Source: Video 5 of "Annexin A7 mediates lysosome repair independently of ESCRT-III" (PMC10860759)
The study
The authors damage lysosomes in cultured human cancer cells with LLOMe, a compound converted into a membrane-damaging form inside endolysosomal compartments, and test which annexins (calcium- and phospholipid-binding proteins) respond and take part in repair.

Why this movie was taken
It tests whether the response under study is specific to one annexin. Live MCF7 breast carcinoma cells stably express EGFP-galectin-3 (green), a lysosomal damage reporter that binds sugars exposed inside leaky lysosomes. They are transiently transfected with ANXA5-tRFP (red); overlap looks orange or yellow. LLOMe (5 mM) is added after the first frame. Spinning-disk confocal, one merged panel. The printed clock runs from 0 to about 15 min (the methods state 12 min at six frames per minute for this construct). Scale bar 9 µm.

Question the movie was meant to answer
Does the distribution of ANXA5 or galectin-3 change after LLOMe is added, and if so, when and where?

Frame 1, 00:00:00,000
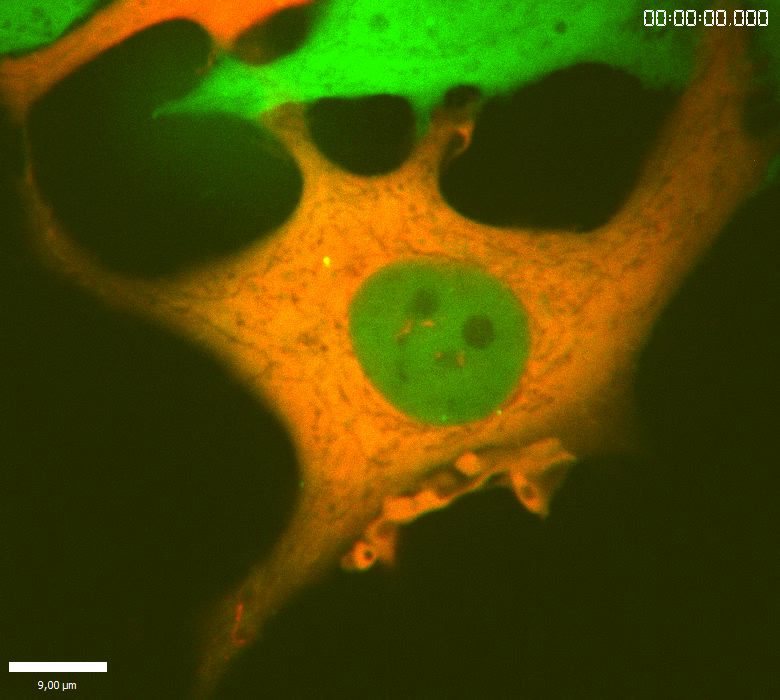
This MCF7 cell is at rest, with most of its lysosomes apparently intact and both reporters mainly soluble. Annexin A5 normally stays in the cytosol while calcium is low, and when calcium rises it binds membranes exposing acidic phospholipids such as phosphatidylserine. Here ANXA5-tRFP fills the cytoplasm and is mostly excluded from the nucleus; the few short ANXA5 streaks inside the nuclear outline are probably cytoplasm-filled folds of the envelope. It outlines fine unlabelled threads and spots, probably mitochondria and vesicles that exclude it, and coats none of them in the cell body. The exception is in the narrow process, where ANXA5 already marks a short streak joined to a ring about 2 µm across, with no matching galectin-3; it may be a membrane remnant exposing phosphatidylserine, or a protein deposit, and it predates treatment. Galectin-3 spreads through the nucleus, sparing the nucleoli, and through the cytoplasm. It cannot reach the sugars lining the lysosome interior unless the membrane breaks, so the one bright punctum beside the nucleus and two faint ones at its rim may be a few already leaky lysosomes, or aggregates. One cell edge is thrown into ruffles with ring-shaped profiles, possibly forming macropinosomes. The neighbour carries galectin-3 with little ANXA5, as expected from transient transfection, and contains a round vacuole that excludes galectin-3.

LLOMe, added next, is processed by lysosomal cathepsin C into membrane-damaging polymers. Leaking lysosomes could release calcium locally, so the experiment asks whether ANXA5 leaves the cytosol for damaged membranes, and whether it does so before galectin-3 enters them.

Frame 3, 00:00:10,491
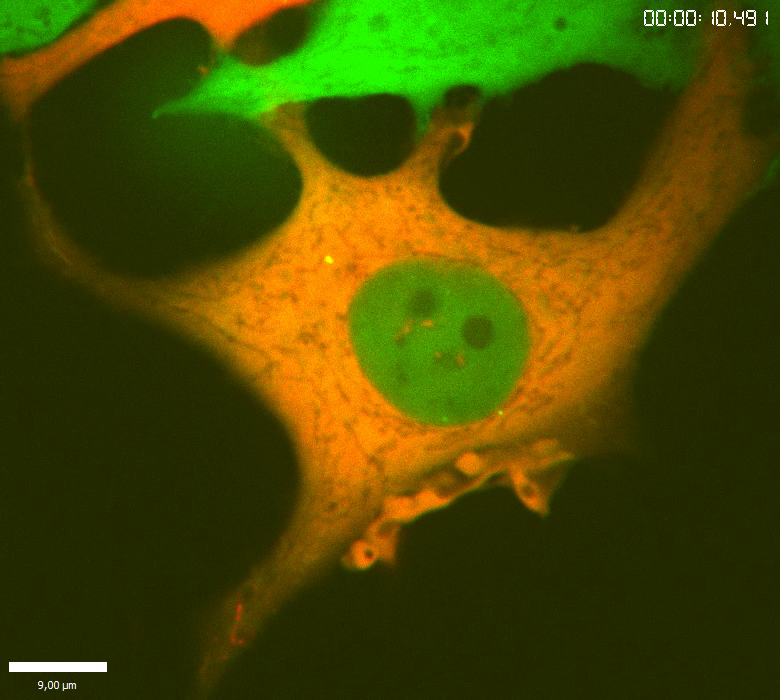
Neither reporter has responded in the first ten seconds: ANXA5-tRFP is still soluble throughout the cytoplasm, and galectin-3 is still diffuse in nucleus and cytoplasm, with no new puncta. The moment of LLOMe addition cannot be seen in these frames, so they may still be close to an untreated state. Even if the drug is already present, a delay is expected, because LLOMe must spread through the medium, enter the cell and accumulate in endolysosomes before cathepsin C can convert it. The lysosomes have therefore probably not yet been breached, although galectin-3 could miss leaks too small or too recent to admit a protein. ANXA5 gathers on no further internal membrane and does not line the plasma membrane; the streak and ring in the narrow process are unchanged. Nothing suggests a calcium rise large enough to recruit it.

The bright galectin-3 punctum beside the nucleus and the two faint ones at its rim persist, so they are stable structures that should not be counted as LLOMe damage. The bright one shifts and changes outline only slightly, which suits either a jostled vesicle or an aggregate. The ruffled edge keeps its form.

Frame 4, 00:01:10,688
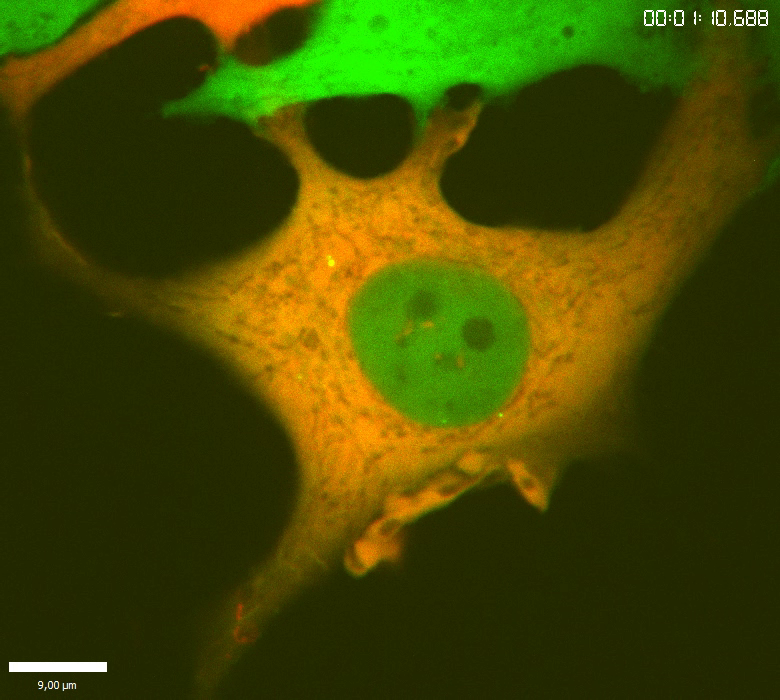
After a one-minute pause in imaging, the cell shows no general lysosomal response. The medium was probably disturbed during that pause, because an out-of-focus haze of galectin-3 light over one cell-free gap has gone; LLOMe may have been mixed in then, so the cell may have met it for less than a minute. ANXA5-tRFP is still soluble, filling the cytoplasm around the excluded organelles without forming new rings or spots or lining the plasma membrane, so nothing suggests a calcium rise large enough to recruit it.

Galectin-3 offers only a hint of change: one faint punctum has appeared in the cytoplasm to the side of the nucleus, and the old bright punctum now shows a small companion. The faint spot could be a first leaky lysosome, but a single dim spot could equally be a pre-existing vesicle that drifted into the optical section. The companion may be a neighbouring vesicle or part of the same cluster. LLOMe is probably still accumulating and being converted.

A rounded, reporter-excluding compartment is now clearer beside the nucleus, possibly an endolysosome, though swelling cannot be told from a focus shift. The ruffled edge has remodelled and its open ring-shaped profile has partly filled in, as ruffles ordinarily do, though LLOMe addition could contribute.

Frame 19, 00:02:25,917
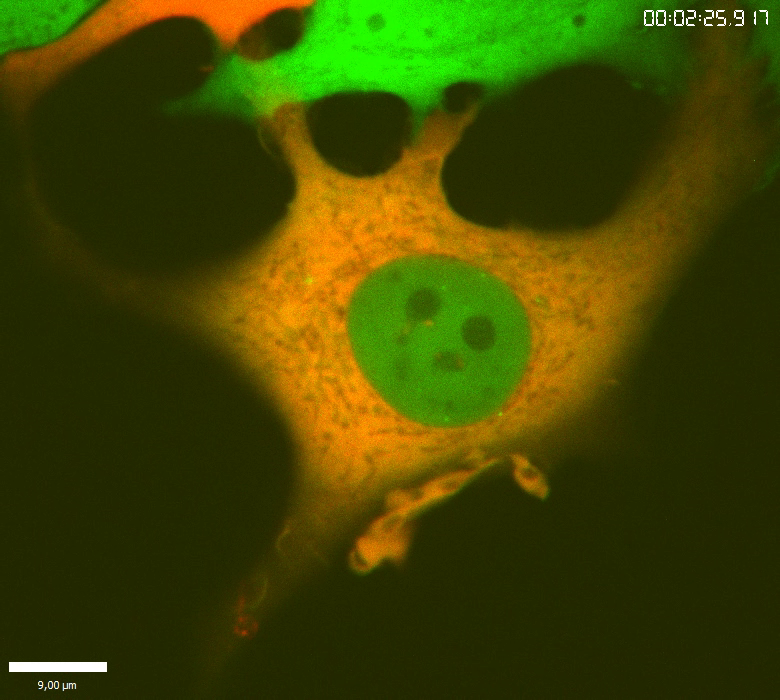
More than two minutes into the recording, the cell still shows no general lysosomal breach, and ANXA5 has not responded: ANXA5-tRFP remains soluble around the excluded organelles, with no new rings or spots and no coated plasma membrane. The ANXA5 ring in the narrow process looks more complete and beaded while the streak above it fades, but both were there at the start and a change of depth explains this better than recruitment.

Galectin-3 gives only weak, local hints. A faint patch beside the far flank of the nucleus has become discernible and now looks somewhat ring-like, as a damaged endolysosome might, and tiny spots appear over the upper part of the nucleus. These could be early leaks, but the thin cell margins have blurred while the nucleoli have sharpened, so focus has probably shifted and could reveal existing vesicles.

The old bright punctum moved about 2 µm away from the nucleus, then dimmed abruptly, probably by leaving the optical section rather than by losing galectin-3. That mobility favours a vesicle or a carried aggregate over a fixed structure. The faint punctum noted at one minute soon vanished, so it should not be counted as a lasting damage event.

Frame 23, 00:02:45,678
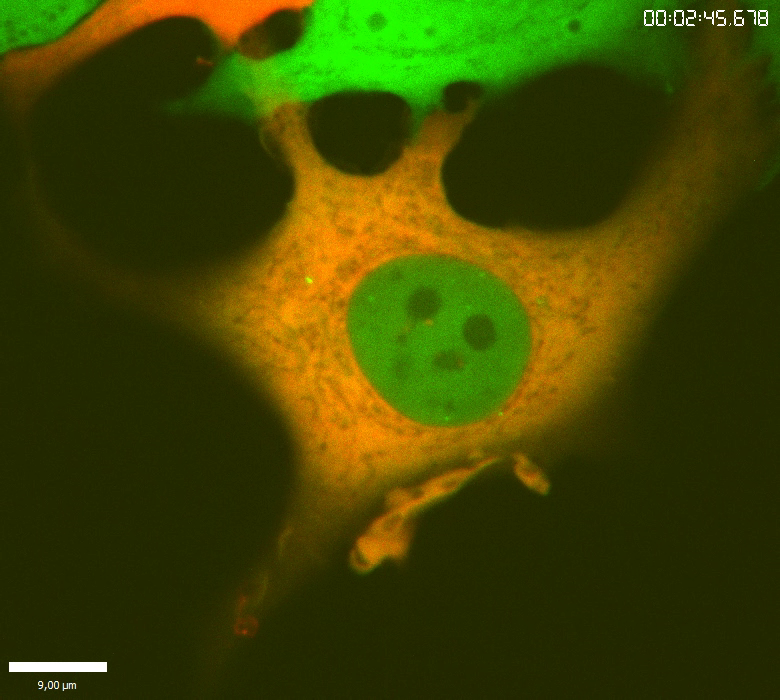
The cell still shows no general lysosomal breach, and ANXA5 remains cytosolic: apart from the old ring in the narrow process, ANXA5-tRFP surrounds the excluded organelles without gathering around any of them, including the galectin-3-positive spots.

The one clear change is in the old galectin-3 punctum beside the nucleus, which regains brightness over about 20 seconds while barely moving, ending as a compact spot. This fits the earlier reading that it had slipped partly out of the optical section and is now drifting back. Fresh galectin-3 binding to a leaky vesicle would look similar, but because this structure was there before LLOMe, its recovery is weak evidence of new damage.

The faint ring-like patch at the far flank of the nucleus persists without clearly brightening, so it is not accumulating galectin-3 as a widening breach should. The tiny spots over the nucleus remain, with perhaps one more near its edge, barely above flicker; they may be perinuclear vesicles or small nuclear aggregates. Probably too few lysosomes have yet been opened enough to admit galectin-3.

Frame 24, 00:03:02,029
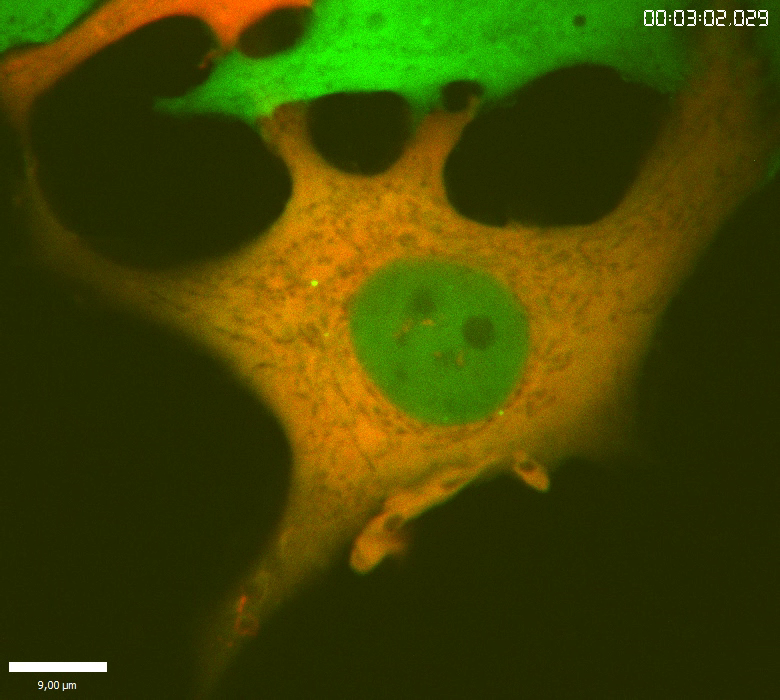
Three minutes into LLOMe, neither reporter shows a general response. The optical section has moved back toward the thin, adherent part of the cell: its margins and the cytoplasmic threads have sharpened, while some nucleoli have faded and the ANXA5-filled nuclear folds are clearer.

With that shift, the ring-like galectin-3 patch at the far flank of the nucleus and the tiny spots over its upper part are lost or barely visible. The earlier suggestion that they might be early leaks is therefore weakened; they were more probably existing structures at another depth. The old punctum is brighter and rounder, and one faint punctum now lies between it and the nucleus, but focus could explain both.

ANXA5-tRFP still fills the cytosol without coating the galectin-3 spots. The ANXA5-rich loops in the narrow trailing process were already there and also look sharper; they may be membrane folds or remnants, and are not evidence of recruitment to lysosomes.

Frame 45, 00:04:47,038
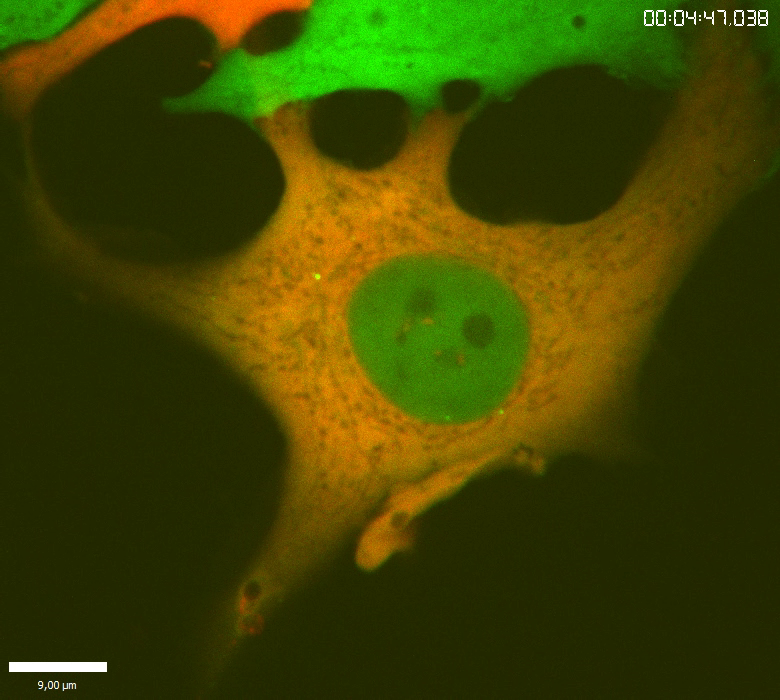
Nearly five minutes into LLOMe, the cell still shows no general lysosomal breach that admits galectin-3. The old punctum briefly elongates, rounds up again and shifts less than a micrometre. The two spots at the nuclear rim persist, and the faint punctum near the nucleus is lost, so it was not a lasting damage event. ANXA5-tRFP remains cytosolic, with no coat on these spots or on the plasma membrane, which argues against a large, sustained calcium rise.

The unlabelled organelles may be changing first: the excluded threads now look shorter and more dot-like. This could be early mitochondrial fragmentation or vesicle swelling, though a small focus change could also shorten their profiles. In the narrow process, a round compartment that excludes both reporters becomes distinct beside the ANXA5-rich loops, which are more compact. It may be a swelling vacuole or one moving into focus, and no new ANXA5 coat accompanies it. The small tip of the ruffled edge shrinks, consistent with retraction or ordinary ruffle turnover.

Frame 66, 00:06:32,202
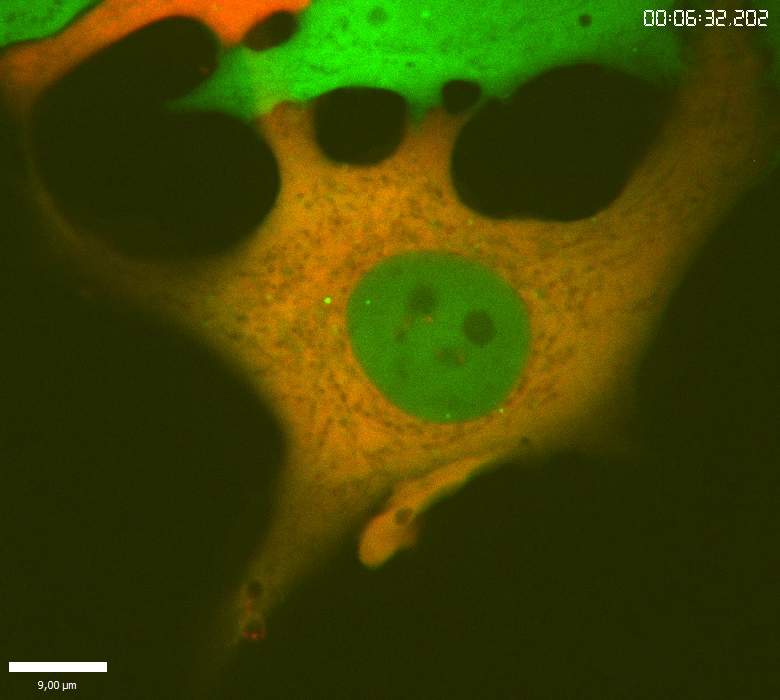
Galectin-3 is probably reaching the first newly breached lysosomes, between five and six and a half minutes on the clock. Near the end of the interval, a distinct galectin-3 punctum appears just inside the nuclear outline and persists while shifting slightly inward. It probably belongs to a vesicle above or below the nucleus. Several fainter spots emerge across the cytoplasm, and one near the edge of the galectin-3-rich neighbour. Their scatter, with nucleoli and nuclear folds little changed, makes a focus shift a weaker explanation than before, though each spot is still dim. The delay fits gradual LLOMe conversion and leaks widening enough to admit protein.

ANXA5-tRFP stays cytosolic and gathers on none of these spots, so galectin-3 is responding without visible ANXA5 recruitment. In the narrow process, the ANXA5 ring has enclosed a round compartment since before LLOMe; its interior now looks darker and the streak beside it has faded, so ANXA5 is not accumulating there.

The old punctum holds still for most of the interval, then travels over 2 µm in its last 40 seconds, confirming its mobility. Excluded threads remain visible, so the suggested mitochondrial fragmentation has not clearly progressed. The ruffle tip has almost disappeared.

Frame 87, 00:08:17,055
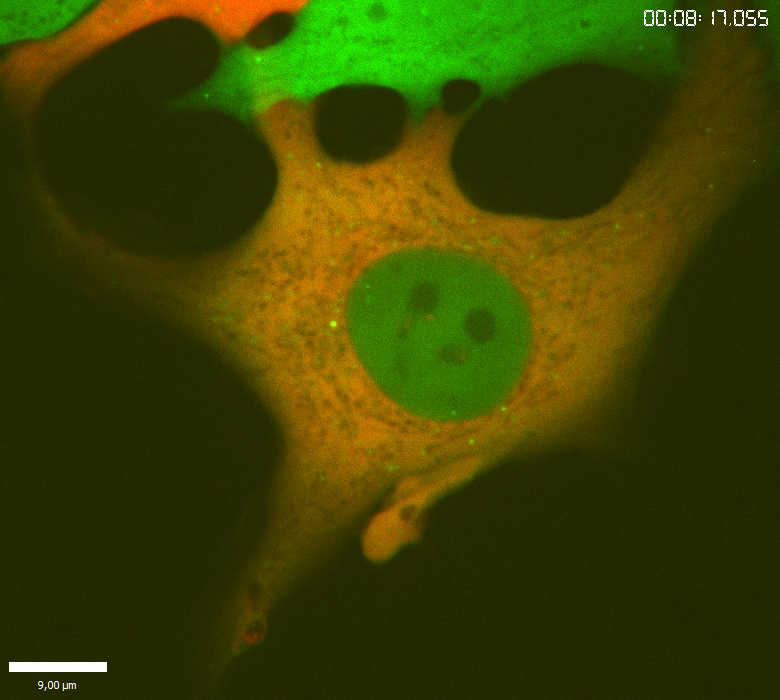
Galectin-3 is now probably entering a growing number of breached lysosomes, eight minutes on the clock. Small new puncta accumulate across the cytoplasm: above the nucleus, out along the broad arm, near the junction with the neighbour, and between the nucleus and the ruffled edge, where one spot appears late and persists. Nucleoli and excluded threads stay in similar focus, so real damage now explains the increase better than a shift in depth. The spots remain small and appear one by one, as expected if individual lysosomes reach a protein-sized breach at different times.

The galectin-3-rich neighbour gives the most direct view of a breach. A round vacuole about 1 µm across had stayed dark since before treatment, with galectin-3 kept out; from about 7:50 its interior brightens, reaching more than half the surrounding cytosolic level by 8:12. Galectin-3 is probably leaking in through its membrane, although a slight shift in depth could also lighten it.

ANXA5-tRFP still fills the cytosol and forms no new rings or excess on these spots or at the plasma membrane, so galectin-3 entry is proceeding without detectable ANXA5 recruitment.

The old punctum moves about 2 µm toward the nuclear flank, mostly in the first 15 seconds, then nearly stops. The punctum over the nucleus drifts and dims, probably leaving the optical section.

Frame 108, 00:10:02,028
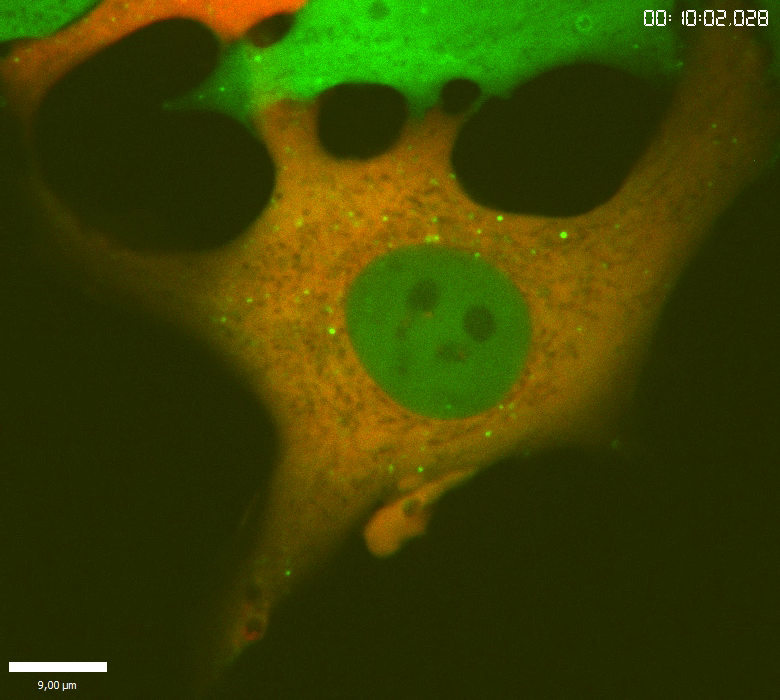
Lysosomal breaching is now widespread, ten minutes on the clock, and galectin-3 is entering many separate compartments. Its puncta build up steadily rather than in one burst. A spot between the nucleus and the nearest cell-free gap appears between two images five seconds apart, already more than half its final brightness, and brightens over the next half minute while shifting under 1 µm. It may have slid into the section, then gone on binding galectin-3. Others then join it above and beside the nucleus, and one appears late in the narrow process. Nucleoli and excluded threads keep similar focus, which strengthens the case for real damage.

In the galectin-3-rich neighbour, the formerly dark vacuole acquires a galectin-3 rim: from about 8:30 a ring about 1.5 µm across strengthens around it while its interior rises close to the cytosolic level. Galectin-3 is probably lining a large compartment that was already there before LLOMe and has now been breached, which also makes a mere focus shift unlikely. The vacuole does not visibly swell.

ANXA5-tRFP remains cytosolic, with no new rings and no depletion of the soluble pool. The yellowish tint of some spots probably reflects galectin-3 over cytosolic ANXA5, not a coat. Damage large enough to admit galectin-3 is therefore not visibly recruiting ANXA5, although brief or weak binding could be hidden by the bright soluble pool.

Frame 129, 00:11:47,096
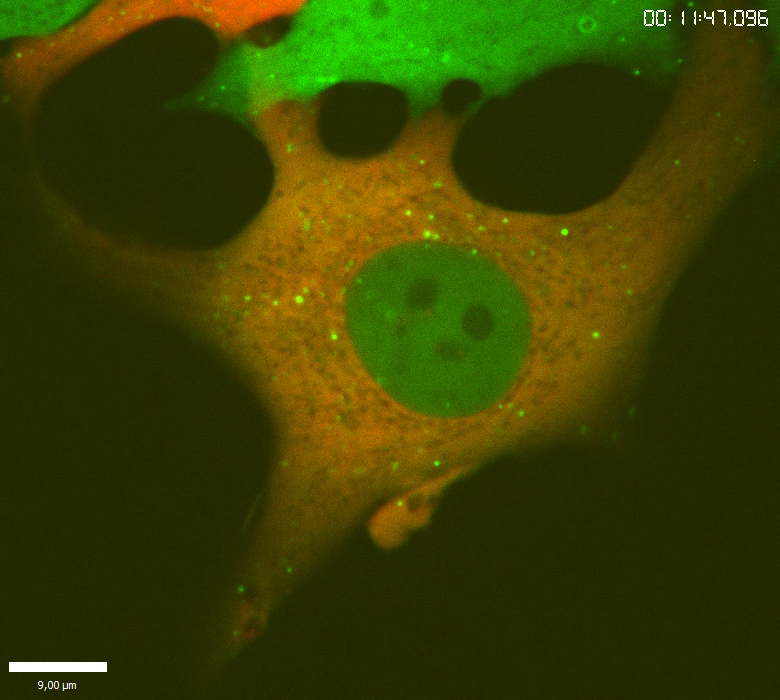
Lysosomes continue to open one by one nearly twelve minutes into the recording, and those already breached keep filling with galectin-3. The clearest case is on the far flank of the nucleus, where a faint spot at 10:12 brightens in place to a plateau over about 25 seconds, as expected if galectin-3 binds lumenal sugars until most are occupied. Beside the nucleus, a larger punctum appears abruptly at 10:32, brightens for ten seconds, jumps about 2.5 µm and then rests for most of a minute; it may have moved into the section, and its true plateau is hidden because the recording clips its brightness. The cluster above the nucleus brightens too. The neighbour's ring strengthens further around the breached vacuole while more puncta appear around it, supporting a stable, galectin-3-lined compartment.

Late in the interval, a punctum appears next to the dark vacuole in the ruffle remnant and then shifts and dims; it could be a breached endolysosome or one that moved in. Faint spots over the nucleus are less certain, because the nuclear folds have faded, hinting at a small focus change.

ANXA5-tRFP remains cytosolic, with no rings around even the brightest, longest-lasting puncta. Slow, delayed recruitment therefore now looks less likely too, at least on this timescale.

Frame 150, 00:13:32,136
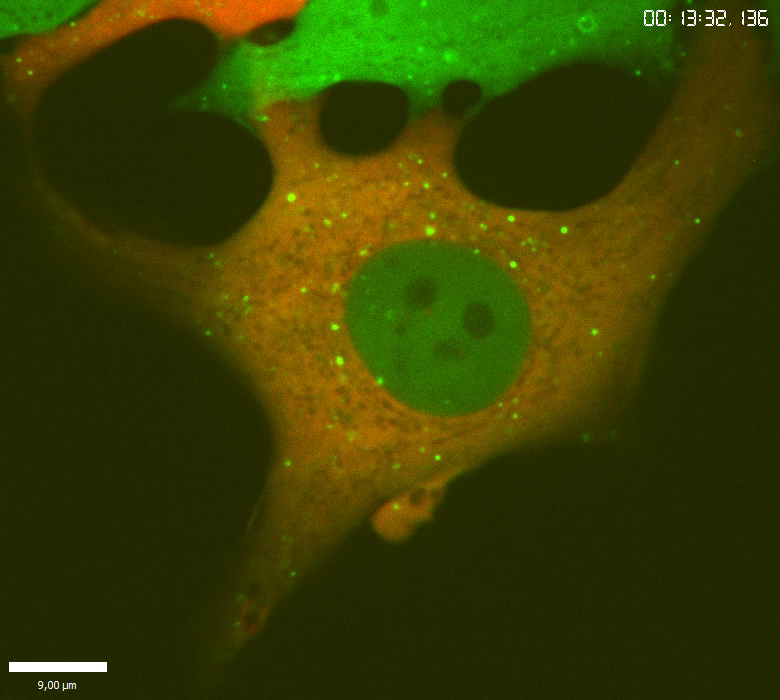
Lysosomes are still being breached and filled with galectin-3 more than thirteen minutes into the recording, and the damaged compartments remain mobile. The clearest gradual filling is at the lower flank of the nucleus, where a faint spot brightens almost in place over about a minute. Other puncta join the outer arms, and the neighbour's ring is brighter still.

Not every new bright spot is a fresh breach. The large punctum beside the nucleus sets off after 12:37, is caught part-way at 12:42 and reaches the neck between the cell-free gaps at 12:47, about 8.5 µm in ten seconds; it then turns back by a micrometre or two and stops. A run at roughly 0.9 µm/s followed by a reversal suggests motor-driven transport along microtubules, so a breached compartment has probably kept working motors. Near the nuclear flank, another bright punctum arrives at 12:52 and two spots briefly form a doublet, which could be contact or overlap rather than fusion.

ANXA5-tRFP remains cytosolic, forming no rings on stationary or moving puncta. Both soluble reporters are retained, so the plasma membrane shows no gross rupture; the galectin-3 response is still proceeding without detectable ANXA5 recruitment.

